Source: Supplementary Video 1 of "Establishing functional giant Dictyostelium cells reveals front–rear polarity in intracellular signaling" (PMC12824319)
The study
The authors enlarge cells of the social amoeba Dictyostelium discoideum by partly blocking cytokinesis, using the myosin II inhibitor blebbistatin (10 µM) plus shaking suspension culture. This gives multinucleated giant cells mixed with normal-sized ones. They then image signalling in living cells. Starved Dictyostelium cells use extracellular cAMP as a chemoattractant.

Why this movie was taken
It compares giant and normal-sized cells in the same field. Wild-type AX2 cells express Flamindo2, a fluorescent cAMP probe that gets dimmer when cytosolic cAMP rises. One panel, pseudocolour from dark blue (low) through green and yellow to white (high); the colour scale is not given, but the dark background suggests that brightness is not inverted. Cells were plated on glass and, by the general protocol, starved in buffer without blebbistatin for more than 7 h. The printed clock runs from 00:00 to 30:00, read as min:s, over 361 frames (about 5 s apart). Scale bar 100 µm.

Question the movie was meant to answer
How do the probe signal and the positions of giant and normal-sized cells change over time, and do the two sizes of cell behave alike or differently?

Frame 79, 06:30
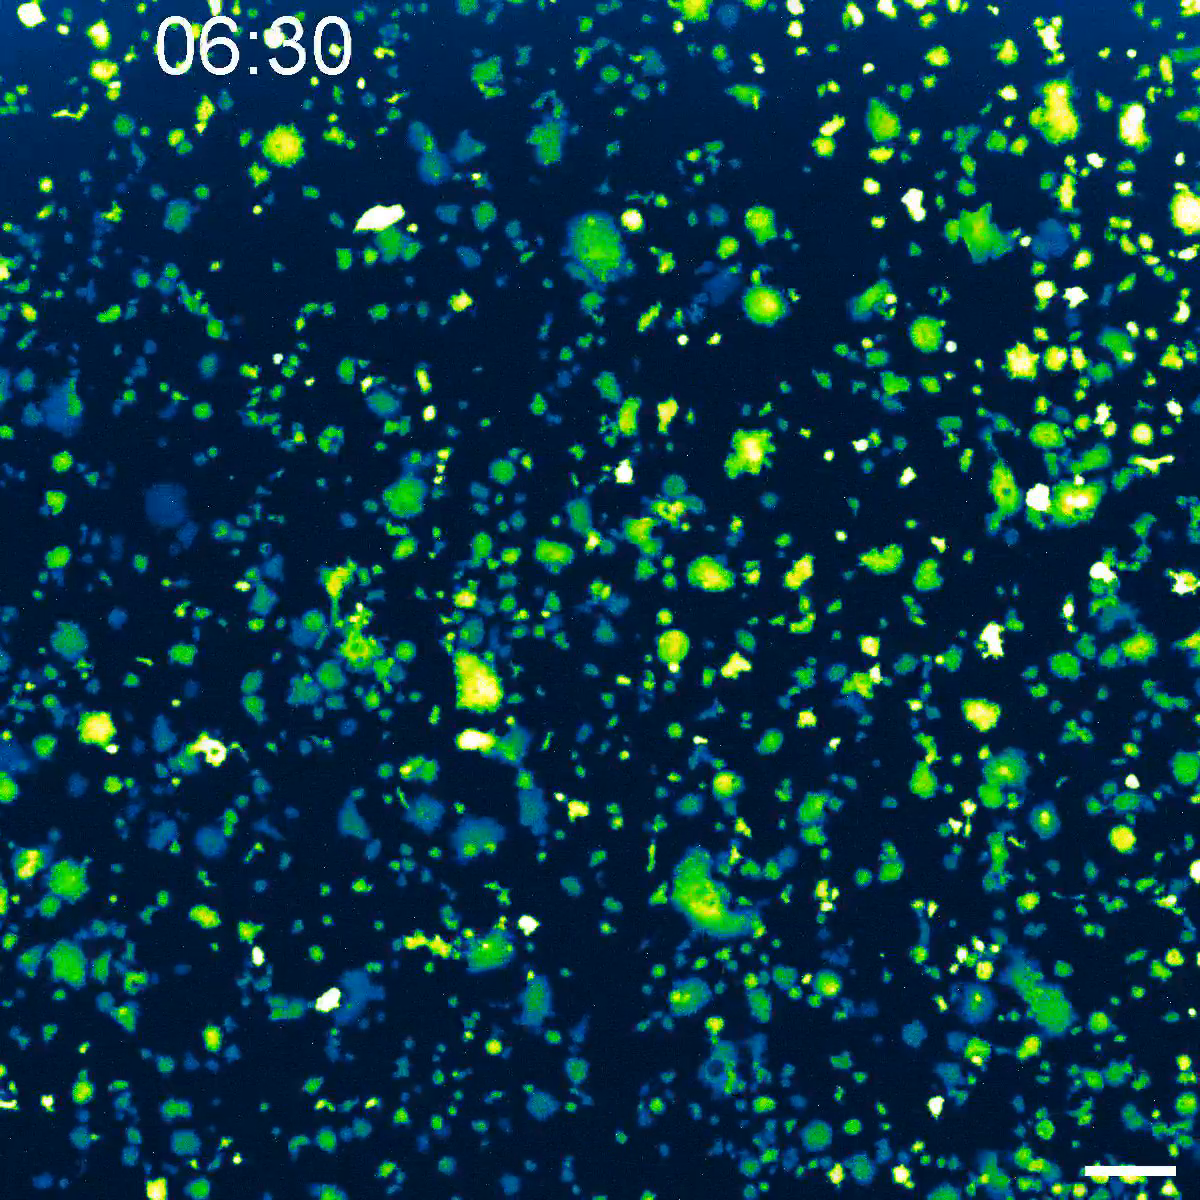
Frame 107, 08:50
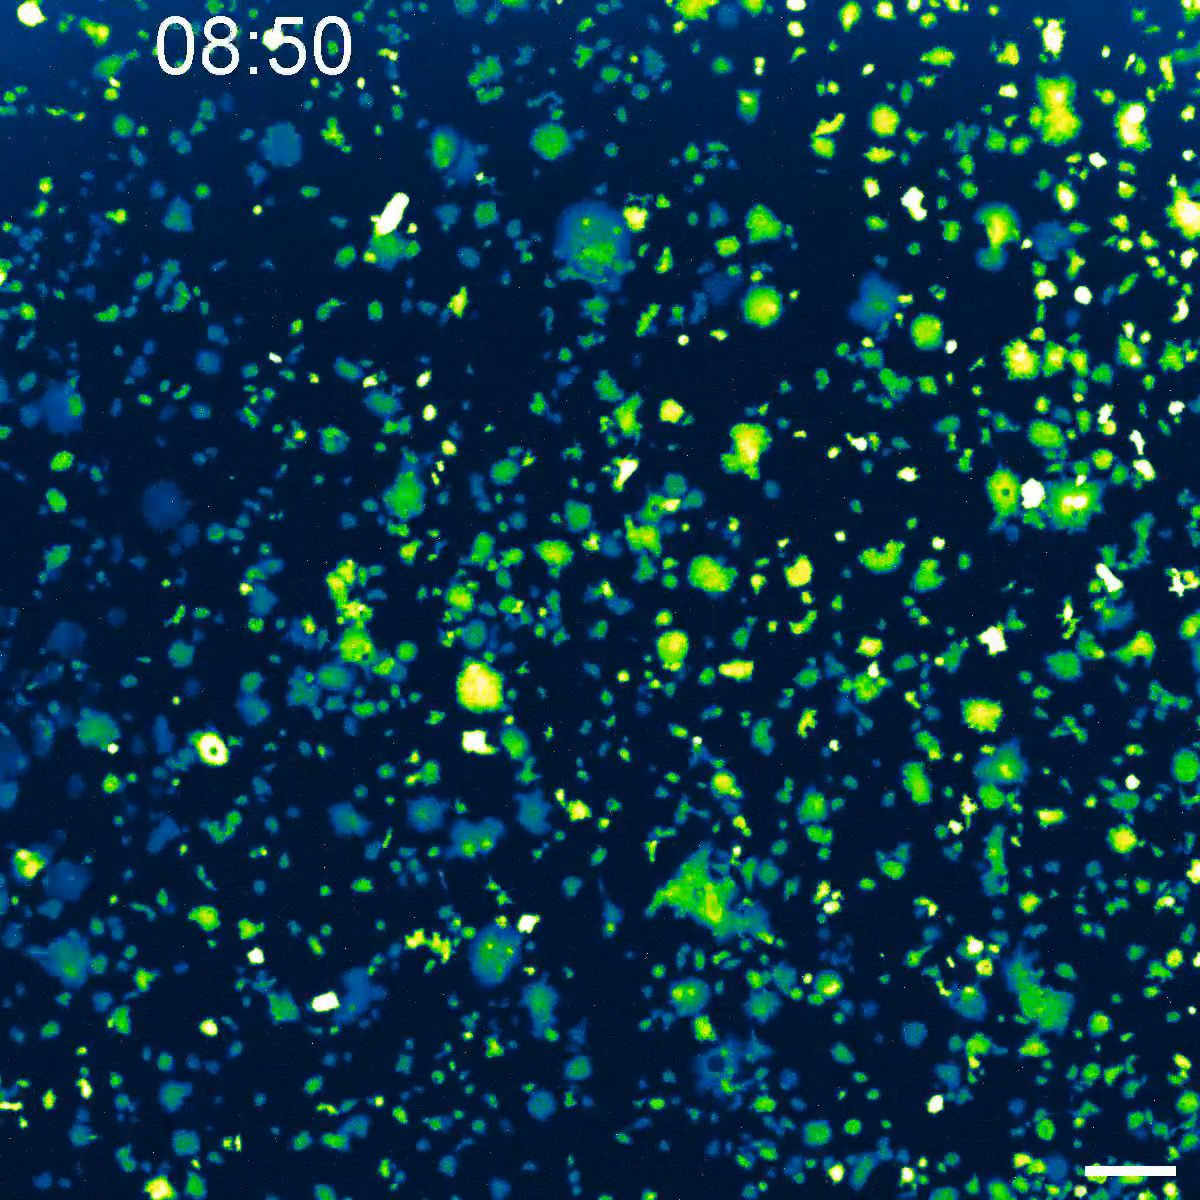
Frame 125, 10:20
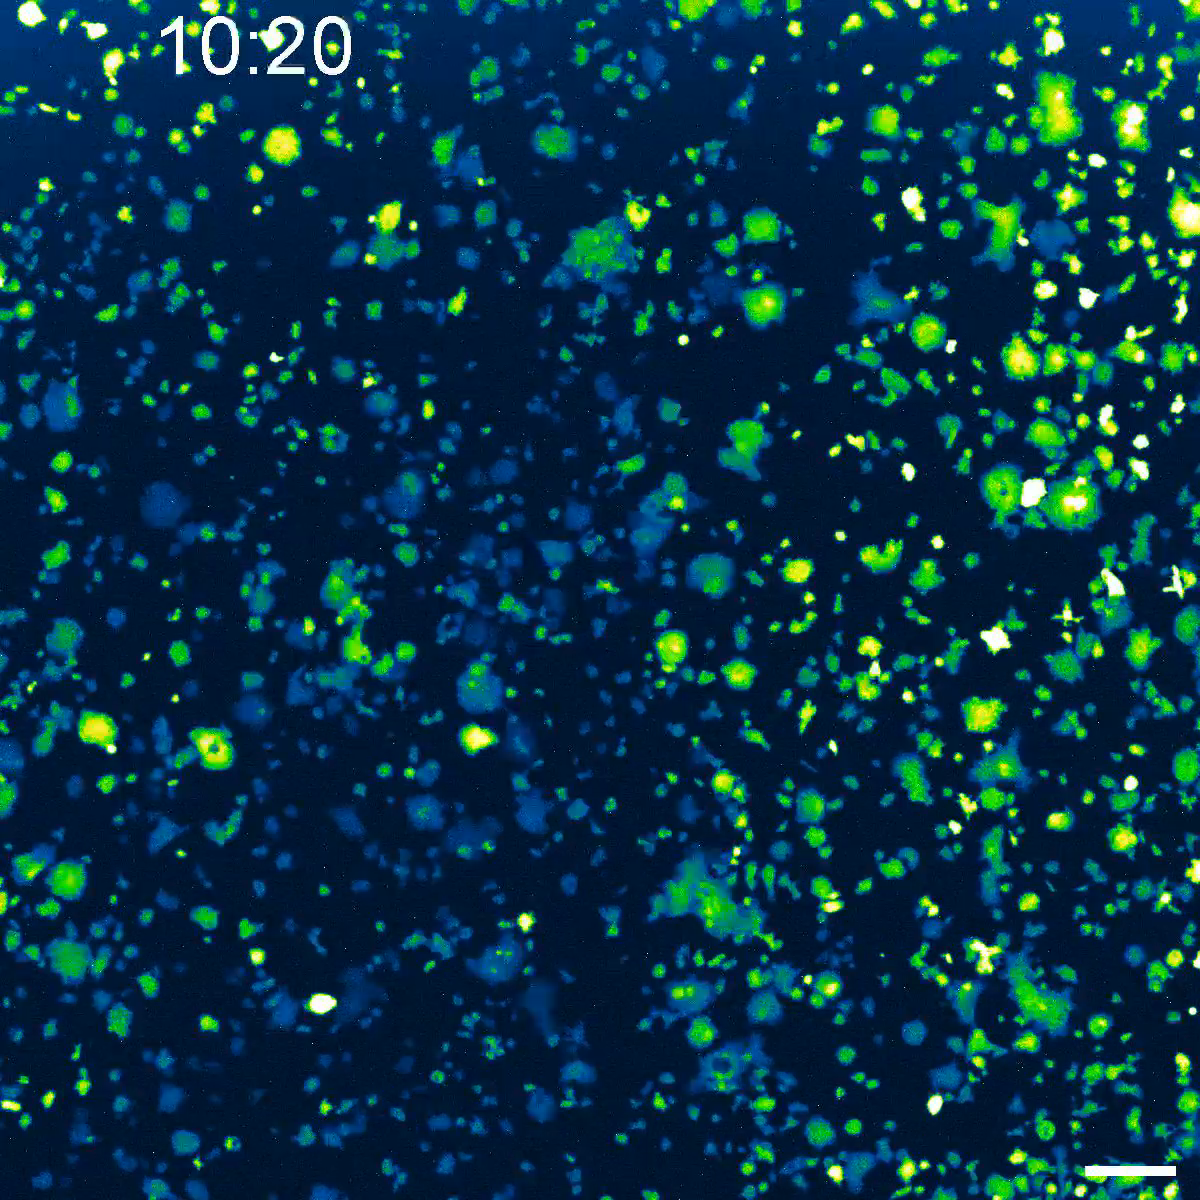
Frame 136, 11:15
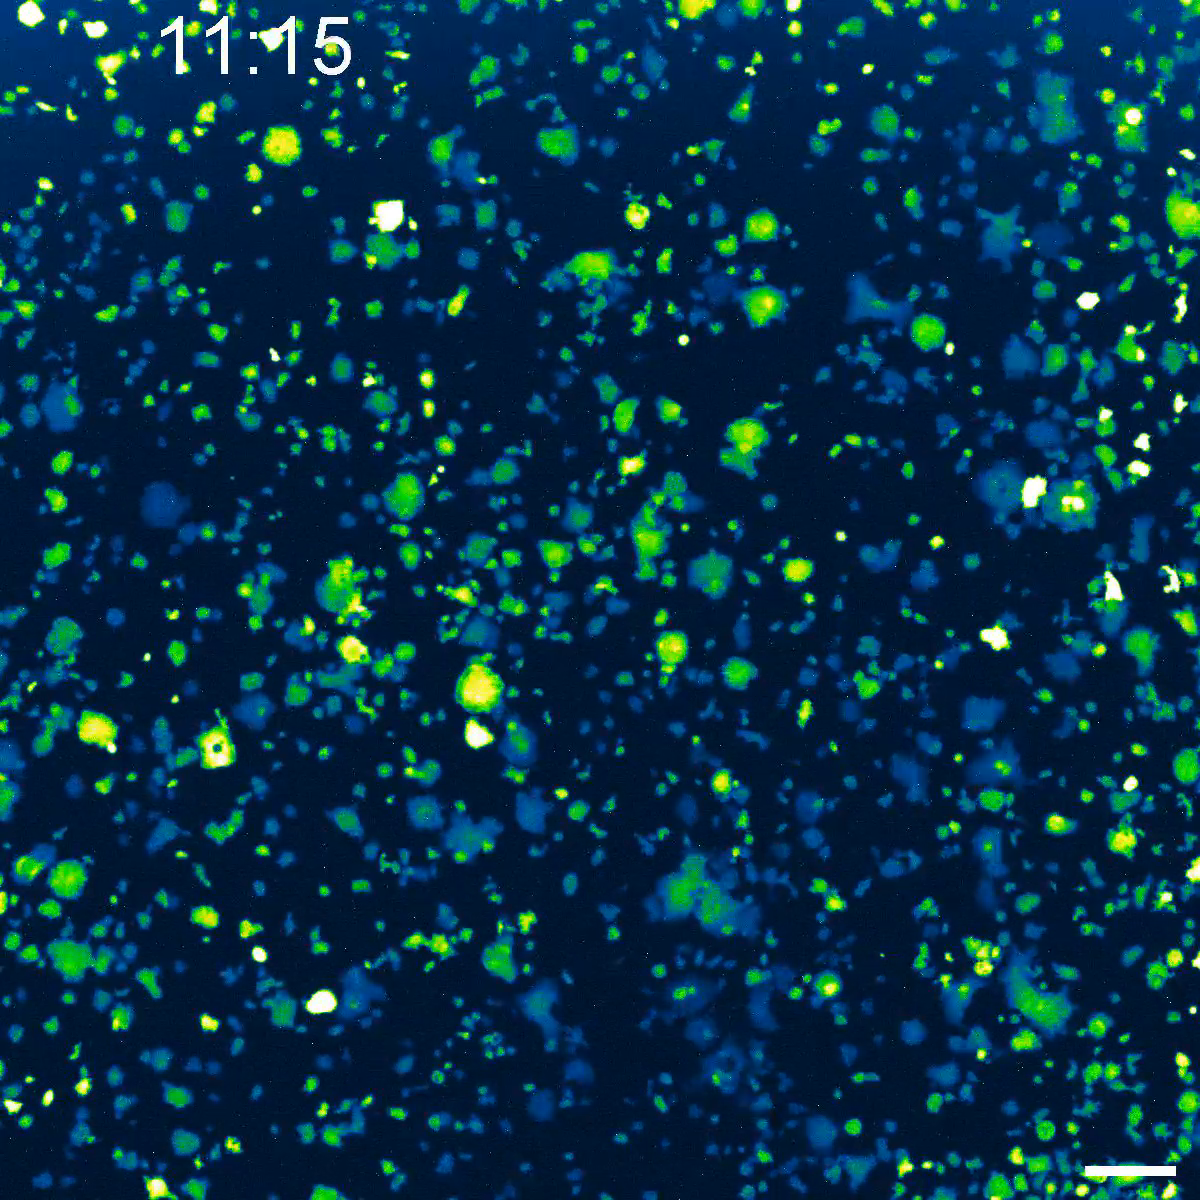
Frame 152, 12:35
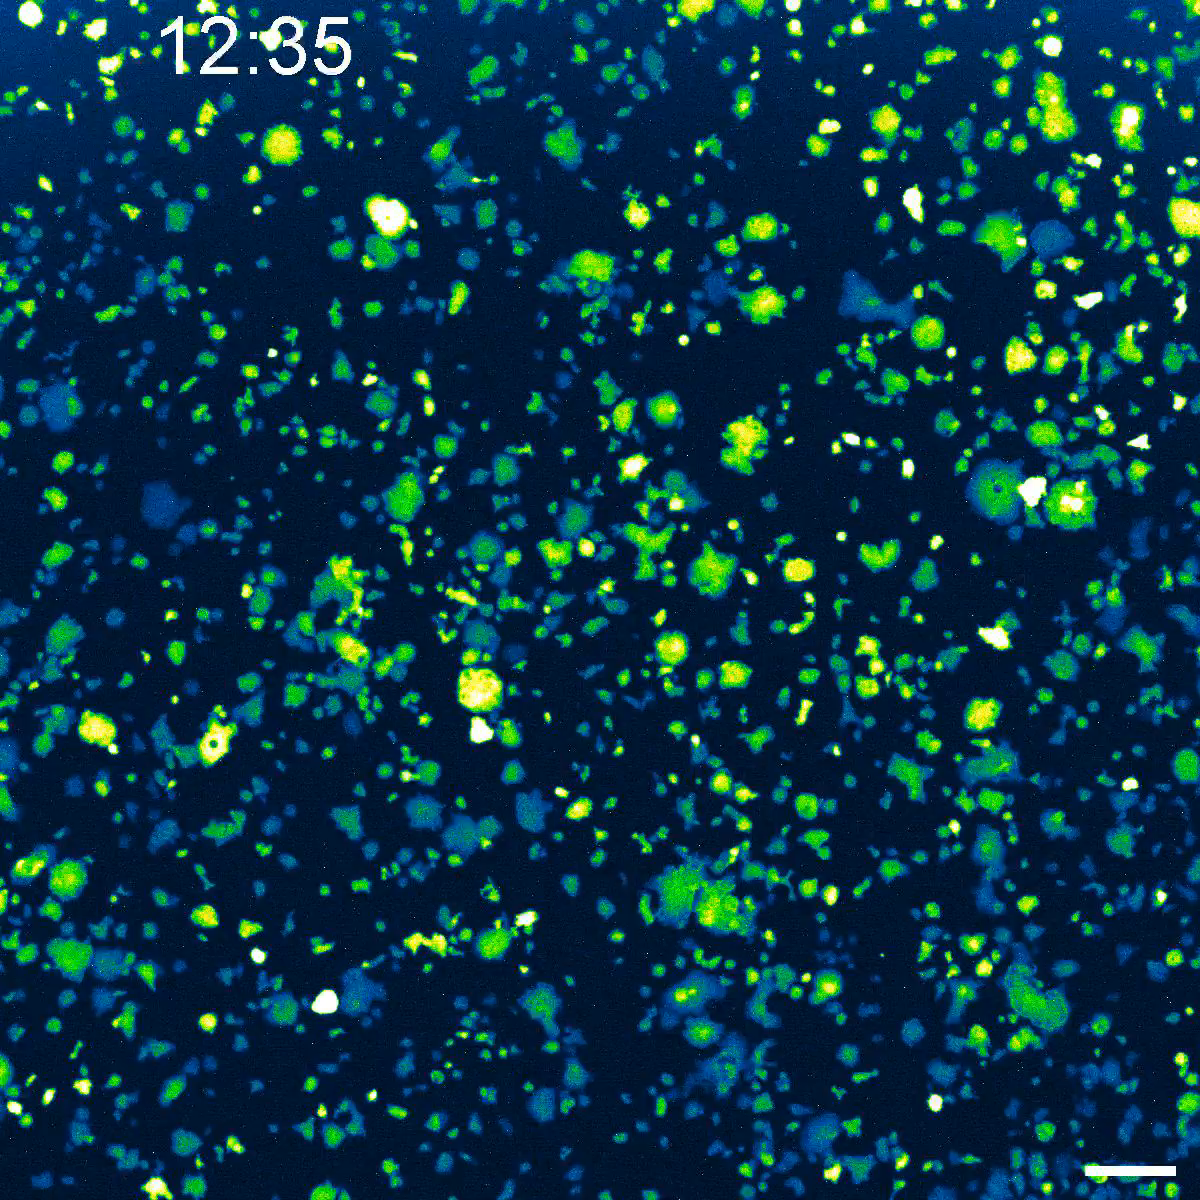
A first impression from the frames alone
A giant spreads and draws in with about the same period as the cAMP waves, but its last contraction starts ahead of the front. Seen: the giant flattens into a thin-rimmed disc during each quiet phase (about 06:30-09:25, 14:40-18:50, 25:00-27:25) and draws in near 10:00, 19:00 and 27:25. The first two contractions coincide with dimming of its neighbours; the third starts on one side while neighbours are still bright, about 50 s early by my notes. Known: cAMP can trigger a transient contraction ('cringe') in Dictyostelium. Inference: the giant may have its own slow spreading-contraction oscillator, loosely entrained by the waves, or contract once it reaches a limiting area. Three events in one cell do not separate these from chance.

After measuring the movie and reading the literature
A giant amoeba pulls in without cAMP cue
One giant Dictyostelium cell repeatedly spreads into a thin disc and pulls its rim in; two of four pull-ins come with a passing cAMP wave, but one comes midway between waves and one starts about a minute before the next wave arrives.

What could not be tested comes first. There is no actin, myosin or extracellular cAMP marker here, no relay block, and only one giant was timed closely. Cause and generality are therefore open.

Starved Dictyostelium relays cAMP as waves, here left to right every 111 frames, 555 s. One giant near the top repeatedly flattens into a thin-rimmed disc and then pulls in. The reader saw three contractions in rhythm with the waves, the last one early.

The movement is real: the field does not drift, and rim kymographs show slow advance followed by collapse. There are four clear retractions, at frames about 119, 225, 273 and 324. The intervals are about 530, 240 and 255 s, so the giant does not keep the wave period.

Surrounding cells time the wave at the giant to about a frame, and begin to dim at frames 115, 225 and 337. Two of four retractions start 20 s after and together with the wave, which would fit a cAMP-triggered cringe. The one at 324 starts about 65 s before the neighbours dim, and about 50 s before the giant's own signal falls, so the reader's lead is confirmed, although the retraction continues into the wave. The one at 273 falls between waves, with no more than a slow 5% dip in total signal.

Is this general? Not shown. Of eight other events inspected, six are at least 32 frames from a wave, but at least two of these come as the cell recovers from its cAMP pulse; three are clearly mid-interval. Across 34 field events the phase test is inconclusive (p about 0.08, leaning to 43 frames after the wave; about 0.56 for the 25 larger). A shrinkage in frames 1-10 may be another wave-linked retraction and speaks for coupling.

So the supported part is narrow: in this giant, 2 of 4 retractions began without a cAMP change. An entrained oscillator is not supported, because the intervals change and different sides retract. A limiting area is not supported, because rim reach differs each time.

The other five movies opened show no repeated cycle; four last only 175-495 s, and Video 12 shows a retraction that begins near a Ca2+ transient. Supplementary Fig. 2a, the figure for this movie, plots cAMP in three other giants and no area. Repeated spreading and contraction is known in latrunculin-treated wild-type cells and in engineered oscillatory cells. I judge this a new case of a known kind.

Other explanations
Probabilities overlap where stated.

1. Two kinds of event: cAMP-triggered contraction (cringe) at waves 2 and 3 plus spontaneous retraction at 273 and 324 (about 45%; overlaps with the best explanation). For: +20 and 0 s fit a cringe, and the possible wave-1 event. Against: by hand estimate, chance puts at least two of four within +/-5 frames of a wave about 5% of the time, so suggestive only.

2. Wave-phase-dependent retraction with a long delay (about 15%): field events lean to ~+43 frames after the wave (p~0.08), and this giant's frame-273 event fits (+48 from the 10% fall). Against: no lean in larger events; the same delay is absent after waves 1 and 2 in this giant.

3. Intrinsic oscillator loosely entrained by waves (about 10%). For: off-wave events. Against: intervals jump from 106 to ~50 frames and sectors differ; 4 events cannot test it. A halving of the period is not excluded.

4. Contraction at a limiting area (about 5%). Against: top-rim reach before collapse 59, 39, 31, 21 px from a fixed point. The body also moves, and mask area is contaminated by neighbours.

5. All retractions follow local cAMP (about 5%). Against: flat own and neighbour signals at 273 and 324. Extracellular cAMP without relay is untested.

6. Thin rims lost under the threshold when dim (under 3% for 273 and 324, where nothing dims; a real concern for field events near waves).

7. A crawling small cell deforms the rim at 324 (about 10%); small cells lie to the right, none seen entering the bite.

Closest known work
PMC6799977 (opened, passages) is the nearest: in starved wild-type Dictyostelium, latrunculin makes a small fraction of cells repeatedly spread and contract, often very regularly. Same: repeated spread/contract of one cell. Differs: normal-sized, drug-treated, regular, no cAMP readout.

PMC6413885 (opened, passages): cortical waves set protrusion size; a lower signalling threshold gives fan-shaped and oscillatory cells (citing Miao et al. 2017, not opened).

Abstract only: PMC8942472 (electro-fused giants with cortical waves); PMC4938087 (cAMP waves depend on F-actin and adhesion). The cAMP cringe is established knowledge; no paper on it was opened.

Left as new: only that in one giant, retraction and cytosolic cAMP are timed together over three waves, and 2 of 4 retractions start without a cAMP change.

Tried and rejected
- Threshold area of the giant: merged with small neighbours and jumped; replaced by rim kymographs and fixed-circle totals.
- Same-period claim: rejected (extra event at 273; intervals 106/48/51 frames).
- Limiting area: rim reach differs at each collapse.
- Drift, splicing, display artefact: none found that matters.
- Phase-locking across field events: inconclusive (p~0.08 for all 34, ~0.56 for 25 larger), not a demonstrated absence. The detector does recover this giant's four events (at 123, 227, 273, 329).
- Counting every off-wave event as unrelated to cAMP: withdrawn, since at least two happen as the cell recovers from its pulse.
- Ca2+ flash as trigger in Video 2: the flash near frame 218 did not visibly precede a collapse; the later bite grew slowly.

